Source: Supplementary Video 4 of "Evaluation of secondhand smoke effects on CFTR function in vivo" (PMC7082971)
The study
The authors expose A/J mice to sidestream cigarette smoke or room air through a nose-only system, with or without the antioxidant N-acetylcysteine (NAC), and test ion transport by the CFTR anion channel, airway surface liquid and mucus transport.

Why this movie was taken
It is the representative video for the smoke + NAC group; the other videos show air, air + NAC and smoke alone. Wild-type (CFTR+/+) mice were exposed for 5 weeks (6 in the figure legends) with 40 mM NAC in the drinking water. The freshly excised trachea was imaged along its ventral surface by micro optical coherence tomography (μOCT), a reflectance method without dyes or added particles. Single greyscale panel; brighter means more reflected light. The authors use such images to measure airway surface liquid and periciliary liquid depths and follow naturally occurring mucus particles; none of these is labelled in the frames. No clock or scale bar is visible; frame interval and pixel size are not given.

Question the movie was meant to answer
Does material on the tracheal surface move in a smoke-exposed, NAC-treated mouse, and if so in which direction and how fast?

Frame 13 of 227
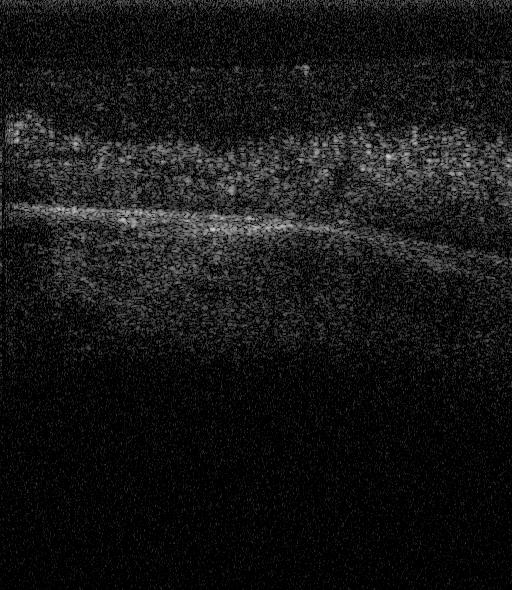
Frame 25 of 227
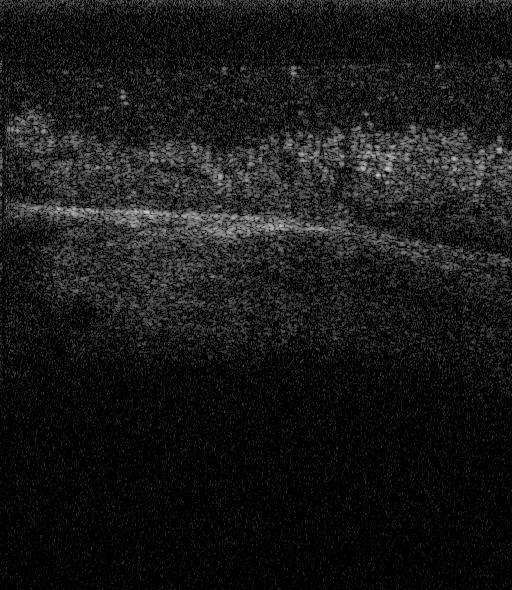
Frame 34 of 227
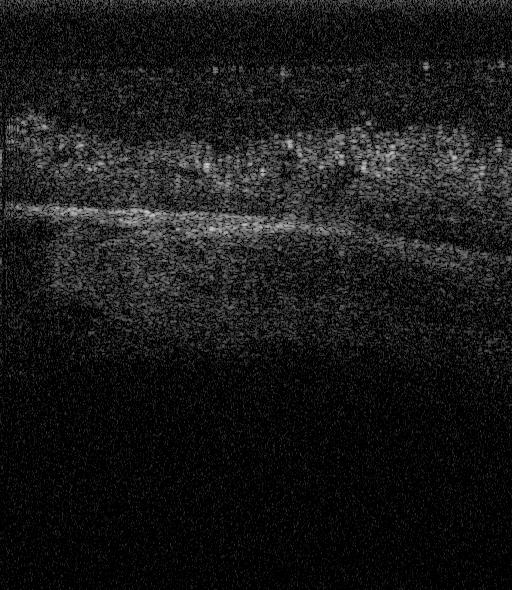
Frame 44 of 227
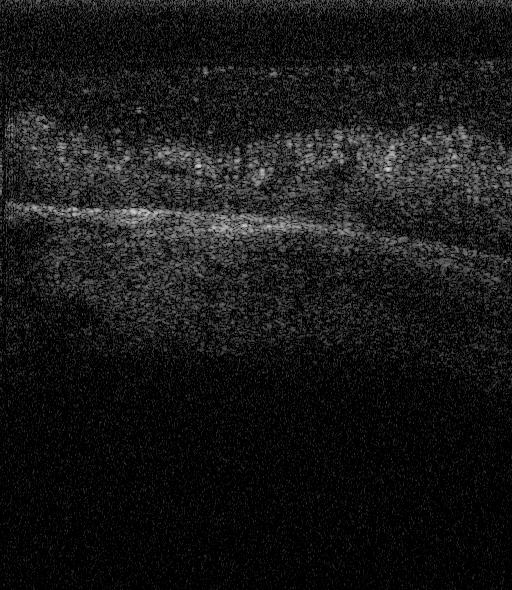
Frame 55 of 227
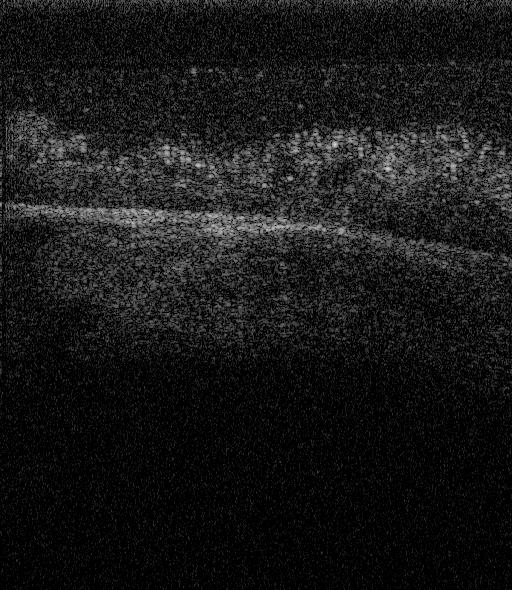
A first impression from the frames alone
Rhythmic spots, probably ciliary tufts, persist beneath a band that is hardly carried. Seen (from the frame-by-frame notes; the contact sheets are too sparse to show rhythm): a few small fixed spots brighten and dim, the strongest about every three frames, while reflectors in the band above fluctuate in place. Established: clearance needs cilia coupled to mucus through a hydrated periciliary layer. Inference: the defect here may be coupling or adhesion rather than loss of beating, so normal beat frequency could coexist with stasis in a smoke + NAC airway. The rhythm shows only at a few spots, so beating may be patchy, or most cilia may be poorly oriented to the plane or hidden by scatter.

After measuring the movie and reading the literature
One beating spot beneath a nearly still layer
In one recording of a windpipe from a smoke-exposed, antioxidant-treated mouse, a single tiny spot at the probable tissue surface flickers as regularly as beating cilia, under a thick grainy layer that barely moves while the liquid above it flows; what the layer is made of was not tested.

What could not be tested comes first. This site has no stain for cilia or mucins, no washing, no ciliary arrest and no faster recording, and the frame rate is unstated. What the still layer is, and why it is still, are therefore inferences.

Seen: 1 rhythmic spot in 1 smoke+NAC movie, not the few the first reader reported. At row 164, column 85, brightness oscillates every 2.77 frames throughout; none of 20,000 shuffles comes near it and every third gives the same frequency. It is absent from blank areas, the whole-frame mean and basal-line brightness, though the basal line's position shows a weak excess at the same frequency. Injected spots of similar strength were recovered 40 of 40 in each stretch tested; weak ones were missed.

The spot lies about 46 pixels above the basal line, under a thin dark cleft. Control epithelium is about 40-50 pixels thick, and in air+NAC 13 of 17 rhythmic clusters lie at that height. But only 5 of 25 do in air and 2 of 8 in smoke, where flicker also occurs at depth. Height alone does not prove cilia. At the instrument's customary 32-40 frames/s the rhythm would be about 12-14 Hz, plausible for cilia, but aliasing is possible. I put a ciliary source at about 75%.

Also seen: the band is nearly still while fluid above flows left at 1.2 px/frame, falling to zero at the band. So the airway surface is not static; liquid slides over a layer that stays put.

Whether that layer is mucus or epithelium is open. Its thickness and lack of a ciliary signal at its top favour overlying material. Its signal persistence resembles control epithelium more than the layer below the cleft does, which counts against this. I put overlying material at about 60%.

Not supported: that beating is normal here, or that coupling or adhesion rather than lost beating is the defect. One spot gives neither frequency nor coverage for an airway, let alone a treatment group.

The paper reports ASL and PCL depth and transport, with no ciliary measure or stationary layer in the passages and figures examined. The nearest work opened found residual beating with reduced transport in infected hamster trachea; mucus slower than its liquid is also known. What is left is one new example and a caution: particle speed in the liquid may not describe the layer beneath. Staining, washing and faster imaging of the same site would decide it.

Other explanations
1. The granular band is the epithelium and its lower part is sub-surface tissue, with the spot inside tissue (about 35-40%). For: band persistence resembles air epithelium; the SHS+NAC still in Fig 8a has a similar granular layer directly under the dark fluid. Against: depth to the bright line would be about 65-110 px, not 40-50; the band top has no ciliary hump, which air does show.
2. Vibration of specimen or instrument (about 7%). For: bright-line jitter is 4.2x median at this frequency. Against: no intensity excess there, and the vibration-like lines are at 0.454 here, 0.402 in air and 0.483 in air+NAC.
3. Chance (under 1%): shuffles and blank controls.
4. Shadow or speckle modulated from elsewhere (about 10%). Air and smoke show rhythm at depth; here there is no excess in rows above the spot.
5. Aliasing (about 20% of the ciliary reading): rhythm stands, true frequency would differ. Not testable in this file.
6. Most cilia lost under the band rather than hidden: not excluded. Injections rule out only uncovered spots about as strong as this one.

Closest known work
NEAREST: PMC9870055 (opened), microOCT of hamster trachea: Fourier mapping of motile cilia; transport falls 67% while mean beat frequency of residual cilia is maintained. Same: residual beating with poor transport, same kind of measurement. Differs: infection, loss of coverage. Left as new: only the single-movie picture of a rhythmic spot under a near-static layer with liquid flowing above, in a smoke+NAC mouse.
PMC5596833 (opened): piglet mucus bundles move slower than the surrounding liquid, suggested to be anchored by MUC5AC. Same: mucus lags liquid. Differs: moving bundles, normal animals.
PMC10827508 (opened): nasal polyps, lower transport with unchanged beat frequency. Differs: human tissue, planar polarity.
PMC3553101 (opened): the microOCT method, with beat frequency from reflectance; 32 or 40 frames/s.
PMC10597513 (opened): rat trachea microOCT, CF, 40 frames/s.
PMC9096080 (opened): CF rat mucus; no direct match in passages read.
PMC7966670 (abstract opening only): title says transport changes are not determined by beat frequency.
PMC4189485: not available.

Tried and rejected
Population of rhythmic spots along the interface: no excess once the one spot is removed. Pooled spectrum: no ciliary hump in main at band top or below, while air shows one and air+NAC sharp peaks. Height as proof of cilia: rejected, since 20 of 25 air clusters and 6 of 8 smoke clusters lie at other heights. Smoke spots as a repeat: rejected, since 0.429 and 0.335 recur at depth. Persistence as a test of mucus versus epithelium: came out against the reading or ambiguous (output cut off before the smoke movie). Shadow test: inconclusive to negative. Intensity versus phase: mean level swings 69-98, no clear travel. Smoke surface contour unreliable. The basal-line tracker jumps between strands near column 205 in main, so offsets to the right are less certain. Raw coherence in a check is high everywhere and was not used.

